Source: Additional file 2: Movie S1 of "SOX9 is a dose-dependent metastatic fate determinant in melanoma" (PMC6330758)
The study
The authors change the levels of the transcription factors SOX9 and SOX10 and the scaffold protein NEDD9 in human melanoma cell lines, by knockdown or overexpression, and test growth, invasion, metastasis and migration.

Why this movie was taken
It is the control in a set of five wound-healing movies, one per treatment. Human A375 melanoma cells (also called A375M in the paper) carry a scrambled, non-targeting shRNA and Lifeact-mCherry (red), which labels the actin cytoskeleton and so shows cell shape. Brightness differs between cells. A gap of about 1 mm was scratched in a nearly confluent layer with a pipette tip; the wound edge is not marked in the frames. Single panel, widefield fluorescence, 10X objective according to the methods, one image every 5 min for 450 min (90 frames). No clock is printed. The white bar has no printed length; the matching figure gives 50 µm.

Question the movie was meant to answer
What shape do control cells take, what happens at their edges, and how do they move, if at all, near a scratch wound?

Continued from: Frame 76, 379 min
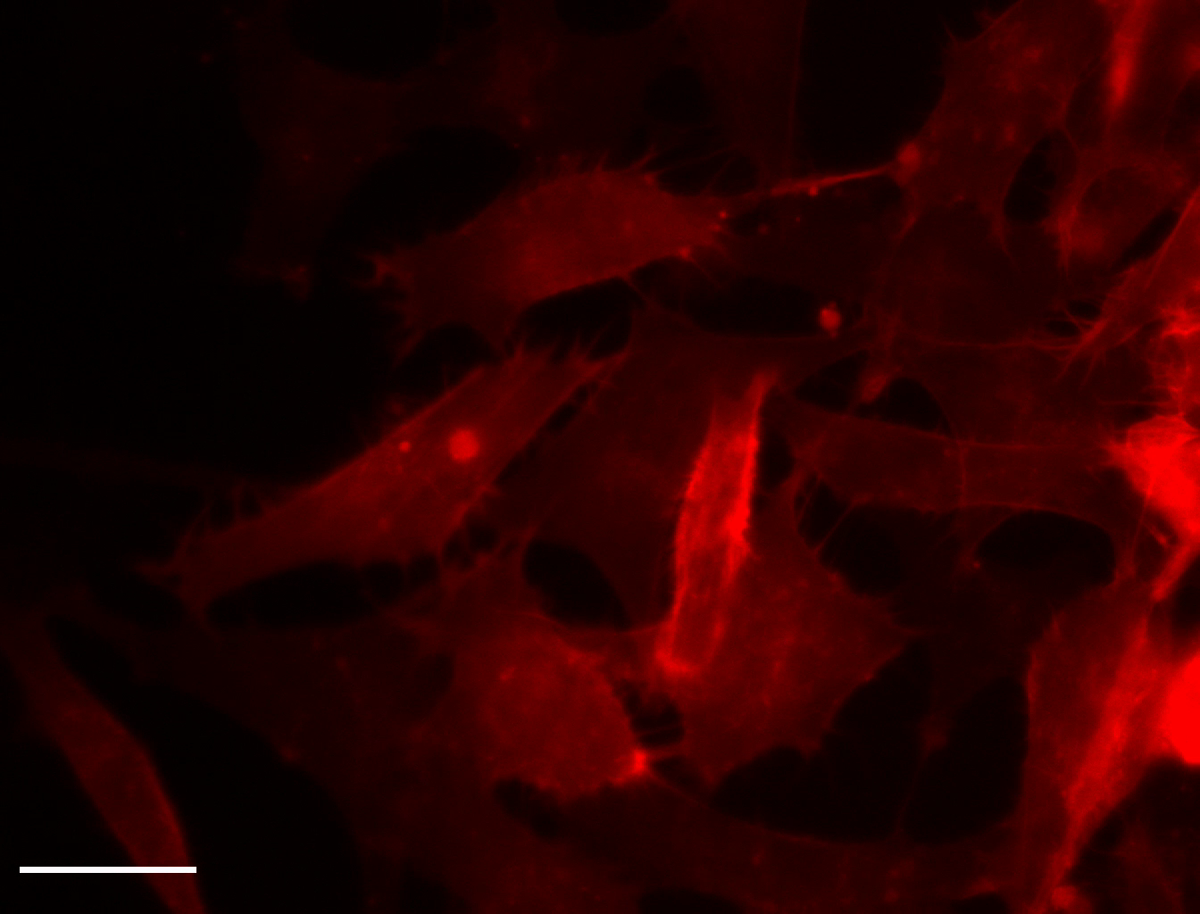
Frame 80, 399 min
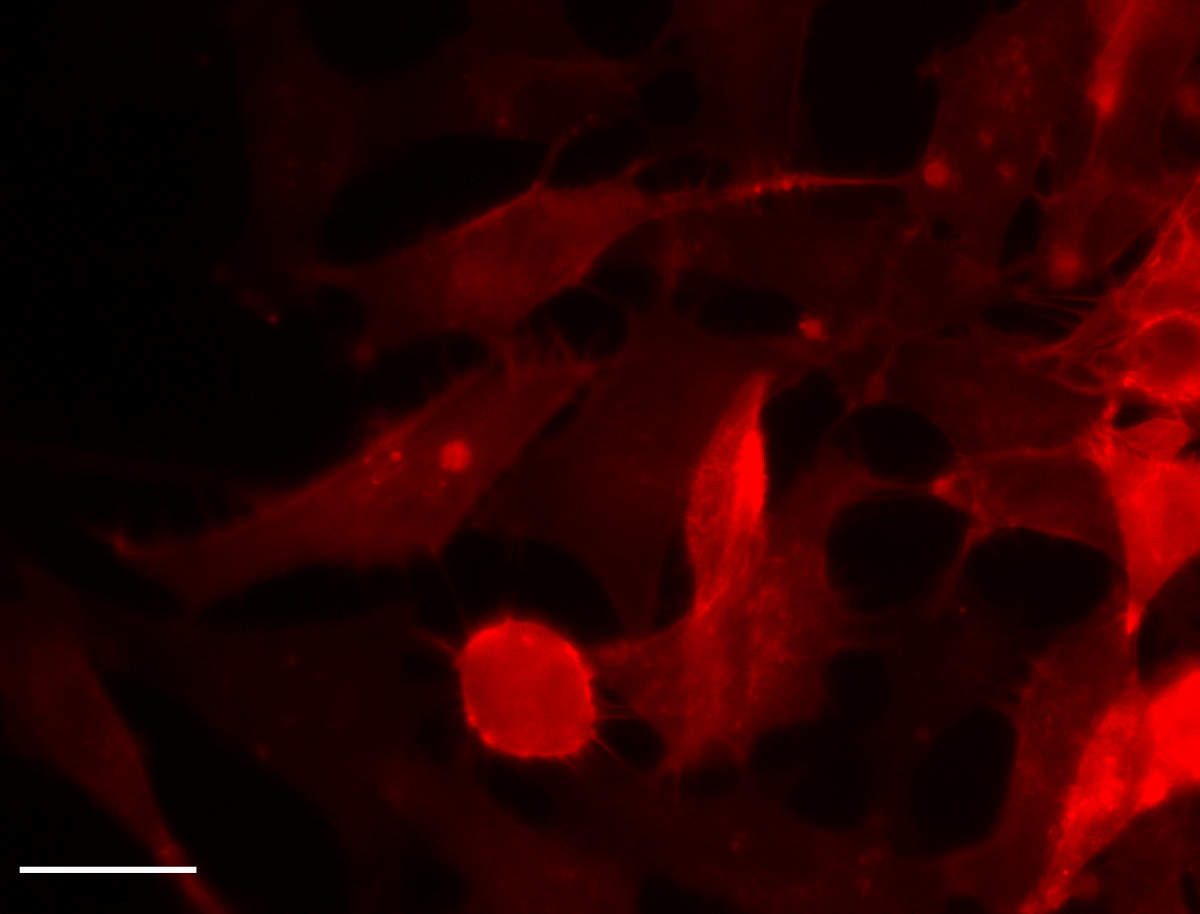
The lower crawling cell abandons migration and rounds, probably entering mitosis. It draws in its broad skirt through 394 min, becoming a compact oval, then within 5 min turns into a smooth, bright sphere about 38 µm across, held by fine, probably retraction, strands. That resembles the earlier cell that divided, with cortical actin and greater thickness likely explaining the brightness, but only division would exclude adhesion loss, which rounds interphase cells along a similar path in other work (PMC10165398). Its earlier rear withdrawal may have been the start of rounding.

Deeper in the layer, probably the same dim cell that recoiled at 349 min now loses its gapward end. That end tapers until 394 min, then snaps back about 40 µm by 399 min into an actin-rich knot, again suggesting tension outlasting adhesion. The spindle's lower end shortens by about 17 µm while its upper tip holds.

The tethered neighbour's front gains about 20 µm as its body narrows and its tether stretches. The brightest margin cell's front gains about 15 µm; its body still lags.

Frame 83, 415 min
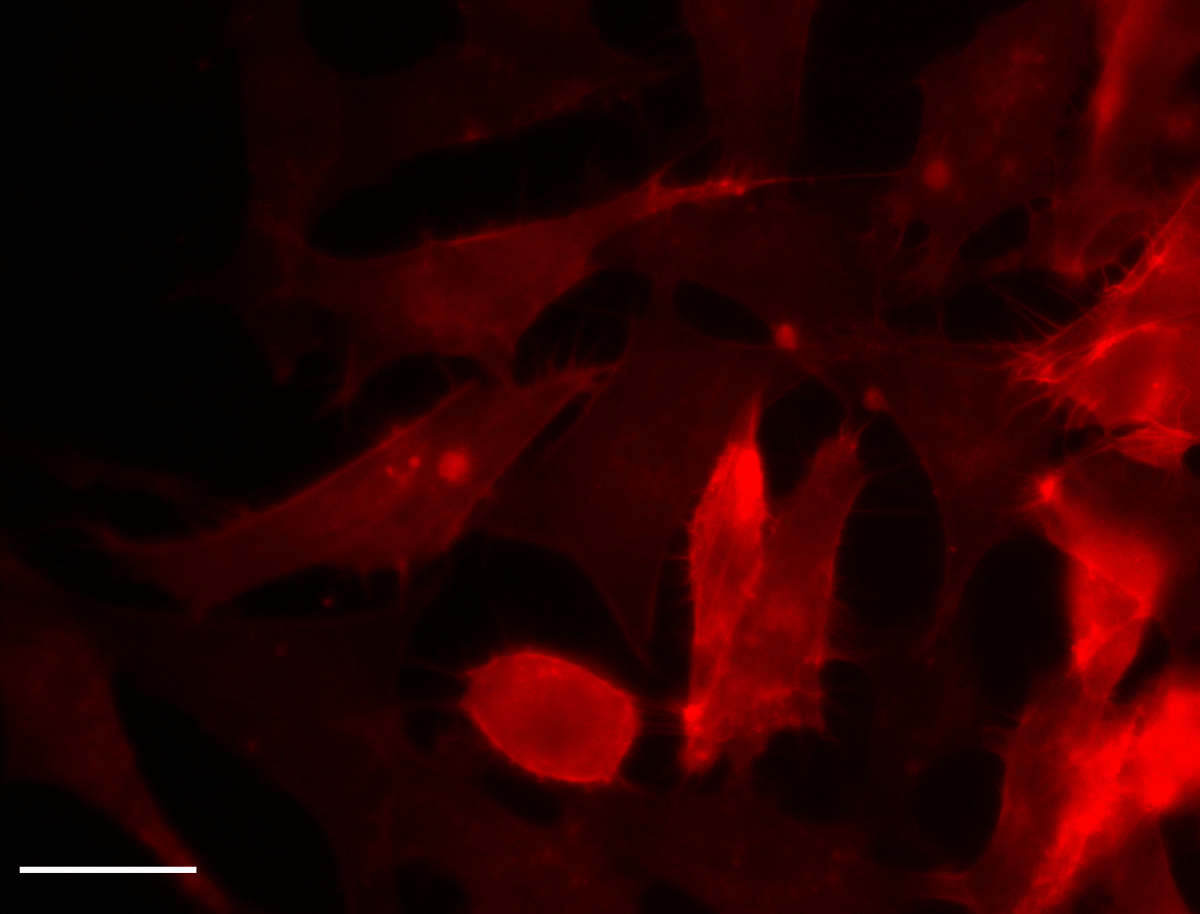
The rounded cell is drawn out of its sphere, so mitosis is not yet certain. By 404 min it is an oblique, pointed oval more than 50 µm long, dimmer and held by fine strands at its ends; it shortens a little but is still oval at 415 min, without a furrow. The strands probably pull it out unevenly, although renewed attachment would look similar. The earlier dividing cell also passed through an oval stage before becoming round, so early mitosis remains possible.

The cell overlapping the spindle parts from the rounded cell by 415 min and narrows into a straight-sided strip with a spiky upper tip. Thin strands span the gap opening on its deeper side, probably retraction fibres.

Farther in, the arm that snapped back at 399 min withdraws about 30 µm more in steady steps, carrying its actin-rich knot into a bright body: gradual release after the snap, and a sign that arm and body are one cell. The tethered neighbour's strand thins to a thread, while the brightest margin cell pauses.

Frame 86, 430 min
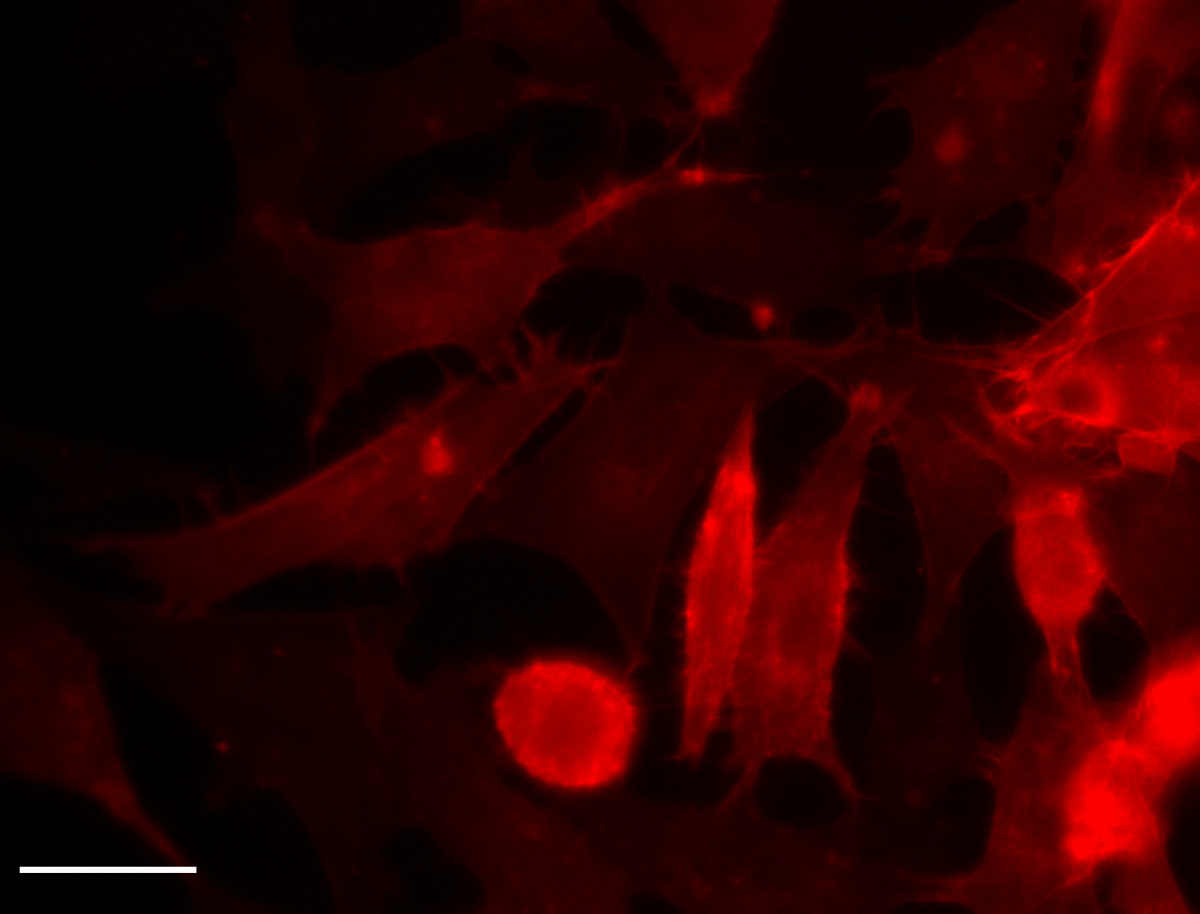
The rounded cell draws its pointed ends back in and becomes nearly circular again, about 42 by 37 µm, by 430 min. Its oval at 415 min was therefore a passing distortion, and mitotic rounding gains support; no furrow is visible, so lasting adhesion loss remains possible.

Around it, cells still pull against their anchors. A cell deeper along the margin holds its arm to 420 min, then loses about 25 µm within 5 min and brightens, leaving strands to the neighbour's tether; its actin-rich tip then edges back toward that contact. The strip-like cell extends both ends, its lower edge forming two corners around a concave arc, probably tension between new adhesions.

Farther in, the cell that withdrew its arm disperses its actin knot by 425 min, becomes a compact oval with a narrow tail and spreads a faint new protrusion. Beside it, a bright cell with a dark, rimmed nucleus crawls gapward behind a dense, spiky edge, spreading over its neighbours by roughly 14 µm. The very bright edge cell contracts, drawing in its long arm, mostly after 425 min.

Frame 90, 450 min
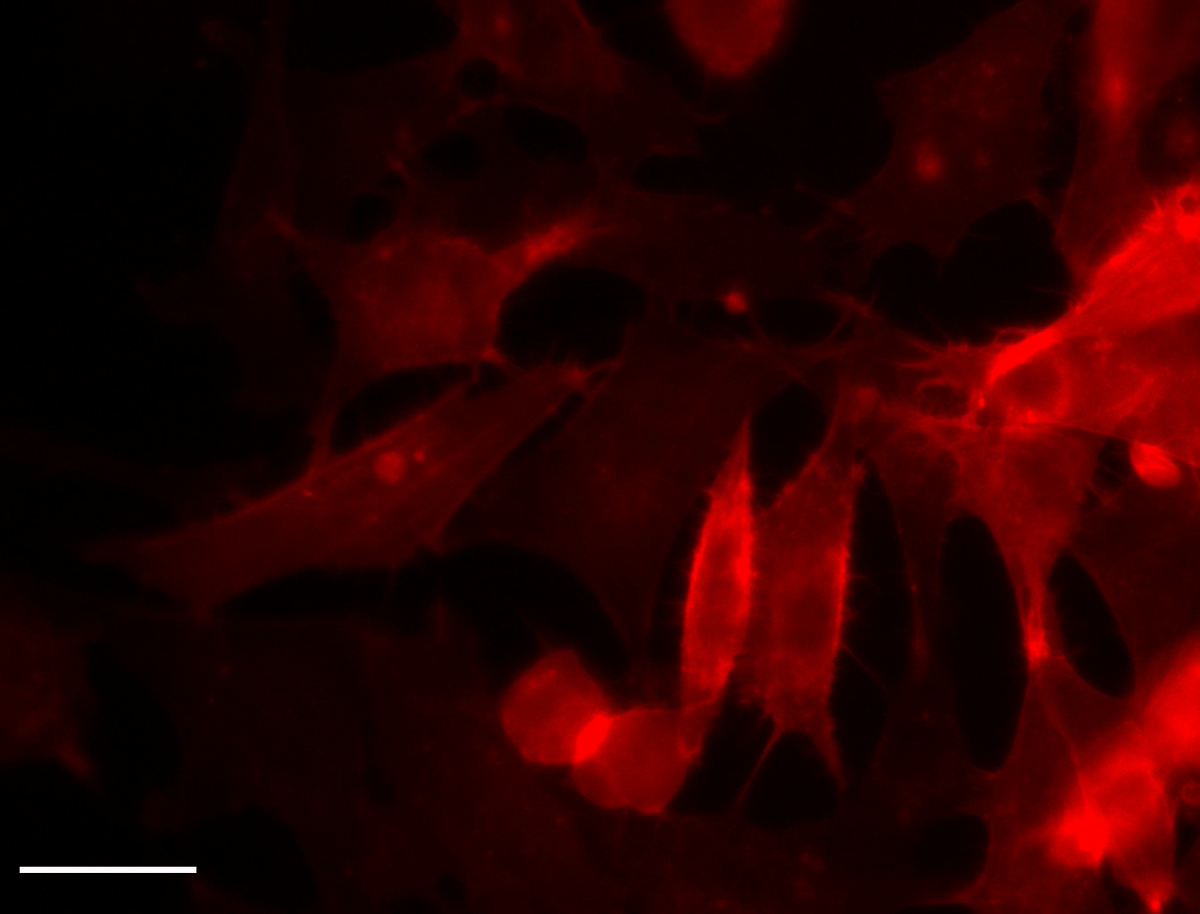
The rounded cell divides, showing that its rounding was mitotic and its brief oval a stage within it. It is still nearly circular at 435 min, lengthens into an oval by 440 min and forms two lobes by 445 min, about 45 min after rounding and sooner than the first division. By 450 min the daughters, each about 31 µm across, meet at an actin-rich interface, probably furrow remnant and contact cortex; abscission is unresolved.

The tethered neighbour releases its long strand, whose actin-rich knot draws in about 45 µm over 20 min, progressively. The cell it had been strung toward also withdraws its point and becomes a smooth, brighter dome; this could be another rounding, but most of it lies outside the field. The brightest margin cell's internal body moves about 13 µm gapward while its front stays put, so its contents are catching up.

Farther in, the compact oval cell re-spreads, dimming as it probably thins, and shifts about 25 µm from its tail, where actin gathers in a knot. The spiky cell beside it carries its nucleus about 16 µm gapward. Control cells thus combine individual, unsynchronised crawling with continued proliferation.

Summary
These A375 cells crawl by coupling actin-rich protrusion at one end to adhesion and, probably, myosin-driven contraction and rear release at the other. The cycle is intermittent and unsynchronised. The bright body inside the brightest margin cell moved about 95 µm gapward by 233 min, with a pause around 51-81 min. It then barely advanced to 379 min while the front kept probing, and gained about 20 µm by 450 min. The steadiest movers were dim: the faint process carried a small body across the gap, and a thin, fan-fronted cell advanced about 130 µm between 147 and 288 min, near 0.9 µm/min. Other cells travelled along the layer or reversed, as at 121 and 147 min. Rears withdrew gradually or recoiled abruptly, up to about 55 µm in one 5 min interval (344-349 min), suggesting that tension outlasted adhesion. Contacts were transient, and overlapping cells slid apart, notably at 101 and 324-379 min. Two cells rounded and divided, forming two lobes by 238 and 445 min. The first pair re-spread by 293 min as thin sheets, the gap-side daughter migrating farther. By 450 min, thin and often faint cells occupied much of the originally empty space.

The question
The movie clearly answers this for one control field. Cells are spread and variable: triangular or polygonal (121, 233 min), spindle-shaped (379, 450 min), briefly compact after contraction (51, 425 min), and lastingly round only around mitosis; the SOX10-knockdown movie, by contrast, contains many rounded cells. Edges carry short spikes, long arms, trailing strands and concave, actin-lined arcs. Some spikes grow, others remain after retraction, so filopodia and retraction fibres coexist; broad, fan-shaped edges on dim cells (177-263 min) are probably lamellipodia, though ruffling is not resolved. Cells migrate individually, in a mesenchymal-like manner, with frequent gapward progress but no uniform direction (0-30, 121-233, 399-450 min). Whether the wound steers them is only partly answered: its edge is unmarked and its far side never seen. Distances rest on the 50 µm bar; rounded cells measure about 36-42 µm, against about 20 µm height for mitotic cells in another study (PMC5668354), so these cells are unusually large or distances are overestimated.

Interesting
1. Abrupt recoils often end in actin-rich knots (212-217, 349, 399 min). They could be collapsed stress fibres and membrane after adhesion failure. I am confident about the recoil, moderately so about the cause. Imaging paxillin with Lifeact every few seconds, with and without ROCK inhibition, would test whether adhesions fail under tension.

2. Division interrupts migration, and the gap-side daughter of the first division resumed it within about 85 min of furrowing, so proliferation may contribute to gap filling. The divisions are certain; their contribution is not, from two events. Histone labelling with lineage tracking, and scratch assays with cell-cycle arrest, would measure it. The second cell's brief oval stage (404-415 min) also invites following its spindle and adhesions.

3. Cells overlap and slide across one another (101, 324-450 min), which could mean weak contact inhibition of locomotion. I am moderately sure of the overlap, since widefield cannot separate heights, and unsure of the mechanism. Confocal imaging of two-colour mixtures, scoring collisions after cadherin perturbation, would test it.

